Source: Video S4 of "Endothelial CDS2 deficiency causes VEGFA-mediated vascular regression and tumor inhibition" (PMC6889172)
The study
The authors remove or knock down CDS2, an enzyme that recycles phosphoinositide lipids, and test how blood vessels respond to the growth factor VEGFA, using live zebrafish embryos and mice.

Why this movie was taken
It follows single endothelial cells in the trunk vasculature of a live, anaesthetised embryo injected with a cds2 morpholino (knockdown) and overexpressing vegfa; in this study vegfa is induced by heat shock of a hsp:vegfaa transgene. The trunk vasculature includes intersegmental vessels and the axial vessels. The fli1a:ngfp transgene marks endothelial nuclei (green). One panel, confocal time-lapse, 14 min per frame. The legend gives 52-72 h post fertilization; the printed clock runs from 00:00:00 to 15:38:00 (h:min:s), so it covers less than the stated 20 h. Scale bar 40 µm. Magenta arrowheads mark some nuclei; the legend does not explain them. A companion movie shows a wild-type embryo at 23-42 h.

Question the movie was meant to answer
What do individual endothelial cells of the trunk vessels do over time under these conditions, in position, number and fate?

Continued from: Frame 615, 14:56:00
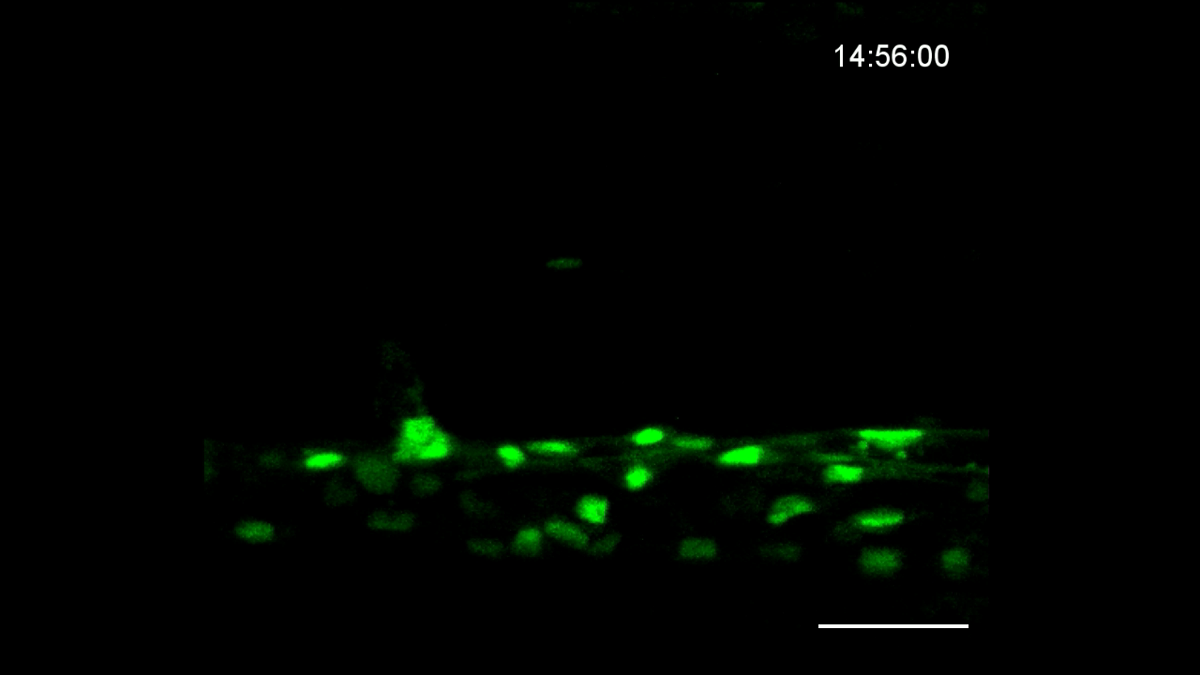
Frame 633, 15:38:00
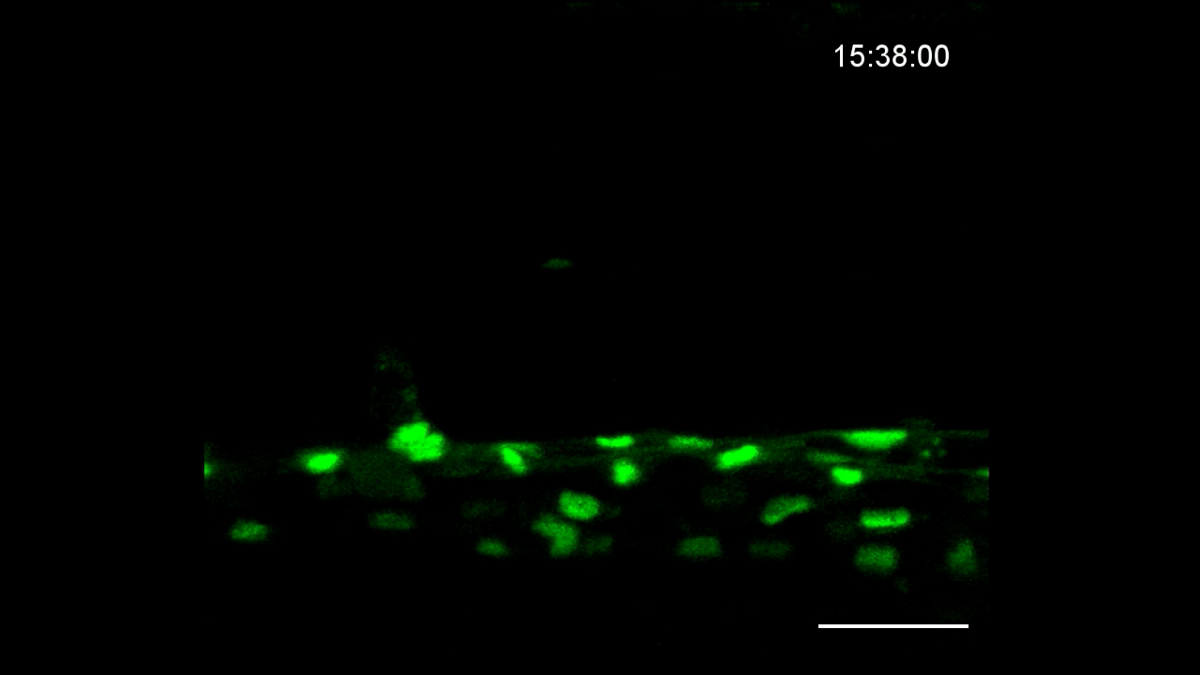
Surviving endothelial cells keep remodelling the axial roof, but none re-enters an ISV. Two roof nuclei between the right and middle ISVs move toward the middle one: after allowing for shared drift, the one nearer the right root slides roughly 7 µm and flattens, while the other moves about 5 µm and overlaps its tilting neighbour. The first had been moving the opposite way, so this looks like back-and-forth movement along the wall, not steady resealing or directed migration.

Beyond the right ISV, a few specks now lie behind the flat nucleus instead of under it, weakening my suggestion that this cell engulfed the debris.

Beneath the middle ISV, the round axial nucleus that dimmed at 14:56 has become a smooth, dim haze roughly 15-20 µm across by 15:10-15:38. The nuclear envelope has probably opened. Mitosis would fit the smoothness, but no daughters have formed after about 40 minutes, so a stalled division or nuclear leakage in a dying cell is also possible. The root nuclei above it sit slightly lower, intact under faint reporter.

By the end, ISV nuclei have retreated or been lost, with two right-root cells apparently dead. Vegfa is evidently not sustaining sprouting here, plausibly because PIP2 is depleted, although neither lipid nor signalling is measured.

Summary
VEGFA normally drives endothelial sprouts dorsally through receptors whose PLCγ and PI3-kinase branches consume PIP2, and CDS2 helps resupply it. In this CDS2-knockdown embryo, heat-shocked at 28 h to induce vegfa, the sprouts lost cells instead of growing. From 00:00 to 02:34, nuclei in the right ISV and the lower nucleus of the middle ISV moved down to the axial roof while neighbours stayed put or moved up, so drift cannot explain it. Some root nuclei flattened along the roof (03:44-05:36), probably joining its wall. A few cells divided: one in the lower axial wall (02:06-02:48), probably one at the right root (from 05:50) and one at the middle root (06:46-07:14). The middle ISV's upper nucleus faded away by 08:38 without reappearing below. Two cells at the right root probably died by apoptosis, breaking up at about 09:20 and 11:40, and their fragments had almost vanished by 13:32. Probable deaths also struck the axial region beneath the middle ISV (12:08) and the roof beyond the right ISV (13:18-14:28). The middle root nuclei survived under faint reporter, while the left ISV drifted out of view. Weak survival and polarity signalling from low PIP2 is plausible but unmeasured.

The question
Partly answered. Individual endothelial cells retreat from the ISVs to the axial vessel, leaving the right ISV without visible nuclei and the middle one with nuclei only at its root. Retreat is clearest from 00:00 to 03:44. Their fates differ: some probably enter the axial roof, two probably divide, and two at the right root probably die. Divisions are few and all complete by about 07:15, whereas clear breakups come from 09:20 on; a nucleus that dispersed smoothly at 14:56 is unresolved. ISV nuclear number falls, but overlap at the roots prevents exact counts. The movie supports vessel regression by retreat plus death without showing its cause: it has no death, membrane or flow marker and only one embryo. Companion movies help partly: cds2 mutants with induced vegfa also lose ISVs by retraction and bursting (52-72 h), while a mutant with only its own vegfa keeps ISV stubs (36-52 h), but ages differ and no vegfa-only embryo is shown.

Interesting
First, nuclei leave before the cell body or wall does: faint reporter still outlined the right sprout, with a darker centre at 05:36, hours after the nuclei dropped. Retreat may begin with nuclear repositioning or lost front-rear polarity. I am fairly confident of the order; a membrane reporter with a Golgi or centrosome marker would test it.

Second, retreated cells apparently divided without rebuilding their ISVs, and at the right root division was followed by death of two cells within about six hours. Vegfa may still permit cycling while migration and survival fail. Confidence is good for the middle root and moderate for the right one, where GFP spread smoothly and then returned to compact nuclei, as in wild-type divisions, but overlap hides the daughters. A histone or FUCCI reporter, with a live ERK sensor, would test it.

Third, cells outside the visible ISVs also broke up, one beneath the middle ISV and one in the roof. Axial cells may be vulnerable too, whether endothelial or other fli1a-expressing cells, while roof nuclei shift back and forth around the gaps. Confidence in death is moderate, in its cause low. A caspase sensor, flow imaging and PIP2 supplementation, which largely rescues cds2 mutant vessels (PMC7058007), would test this in several embryos.

